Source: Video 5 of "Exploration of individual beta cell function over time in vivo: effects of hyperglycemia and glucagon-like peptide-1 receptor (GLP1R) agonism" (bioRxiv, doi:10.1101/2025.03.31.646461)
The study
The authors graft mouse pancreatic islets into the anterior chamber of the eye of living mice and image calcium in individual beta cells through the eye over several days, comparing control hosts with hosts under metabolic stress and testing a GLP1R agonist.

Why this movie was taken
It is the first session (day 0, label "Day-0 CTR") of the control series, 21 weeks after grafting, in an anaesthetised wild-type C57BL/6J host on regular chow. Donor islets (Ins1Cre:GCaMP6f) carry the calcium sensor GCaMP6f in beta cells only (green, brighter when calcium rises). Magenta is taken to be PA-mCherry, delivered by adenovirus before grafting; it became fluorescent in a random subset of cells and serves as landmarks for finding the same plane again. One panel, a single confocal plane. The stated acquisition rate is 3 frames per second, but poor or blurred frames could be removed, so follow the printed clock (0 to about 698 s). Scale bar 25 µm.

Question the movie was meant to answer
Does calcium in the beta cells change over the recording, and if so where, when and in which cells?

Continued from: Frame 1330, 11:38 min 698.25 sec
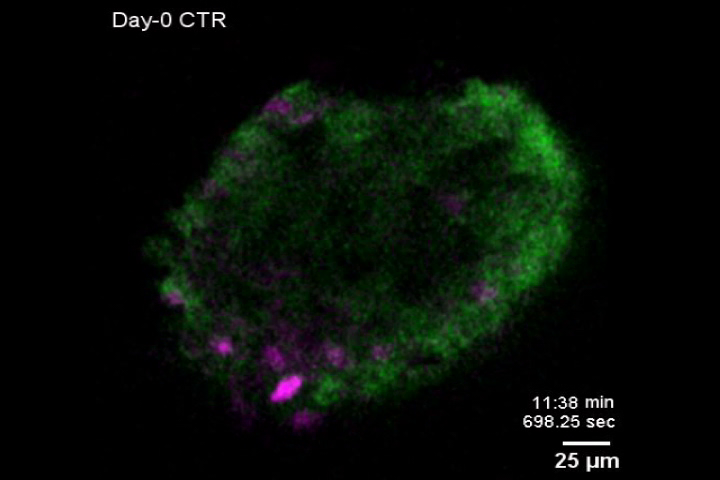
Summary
Beta cells convert blood glucose into calcium signals: metabolism raises ATP, KATP channels close, and depolarisation opens calcium channels. Connexin 36 gap junctions share that depolarisation, and potassium currents probably end each pulse. None of these steps was measured here; GCaMP6f reports only the calcium.

The grafted beta cells fired repeated shared pulses without added stimulus. Eight occurred in the first five minutes, with onsets near 3, 31, 77, 114, 165, 197, 231 and 271 s, so 28 to 50 s apart. Most began on the far rim, opposite the main landmark cells; the second and sixth began at the upper left, and the fifth rose at both sites together. A rest of a little over 100 s followed. A far-rim start at about 398.65 s then opened an active phase that included an islet-wide plateau from about 435 to 488 s. After a second rest of about 150 s, the far rim fired alone near 646 s and failed to spread, rose again from about 673 s, and by 698.25 s had most of the islet with it.

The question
Yes: calcium in the beta cells changes repeatedly, and the movie shows this clearly at the level of regions. Closely matching planes rule out movement alone: rest at 95.9 s against activity at 234.85 and 411.25 s, and rest at 0 s against activity at 698.25 s. Most of the islet takes part. The far rim often leads (3.15, 77, 114.8, 231.7, 398.65 and 673 s) and usually finishes late (91.35, 129.15, 250 s), though not after the long plateau. The lower left usually joins late.

It answers only partly for individual cells, because cell borders are unclear and the plane swings back and forth by seconds, so only some landmark cells can be followed.

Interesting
First, the far rim often leads and stays active longest, but some waves started at the upper left. In isolated islets leading cells also lie at the periphery and change between waves, and glucokinase activity strengthens them (PMC11820133). Here they may be more excitable, or better supplied by vessels. I am confident of the pattern, not the cause. Silencing those cells optogenetically, and imaging vessels, would test this.

Second, rests of about 100 and 150 s flank a very active phase, and the far rim's return from the second rest first failed to recruit its neighbours, then took about 16 s to do so. Slow metabolic cycles or changing host glucose could modulate excitability. Confidence in the timing is high, in the cause low. Clamping glucose while imaging an ATP/ADP sensor would separate these.

Third, the PA-mCherry landmark cells appear to take part. Upper-left ones rise more than the tissue around them, and the strongest lower ones rise with their late-joining region (81.9, 411.25, 485 s), although strong PA-mCherry makes this hard to see. One lower-rim landmark was still strongly active at 499.45 s, after its neighbours fell. Confidence is moderate, since blur from neighbours remains possible. Separate channel traces from a volume recording, then insulin staining of the same cells, would decide.

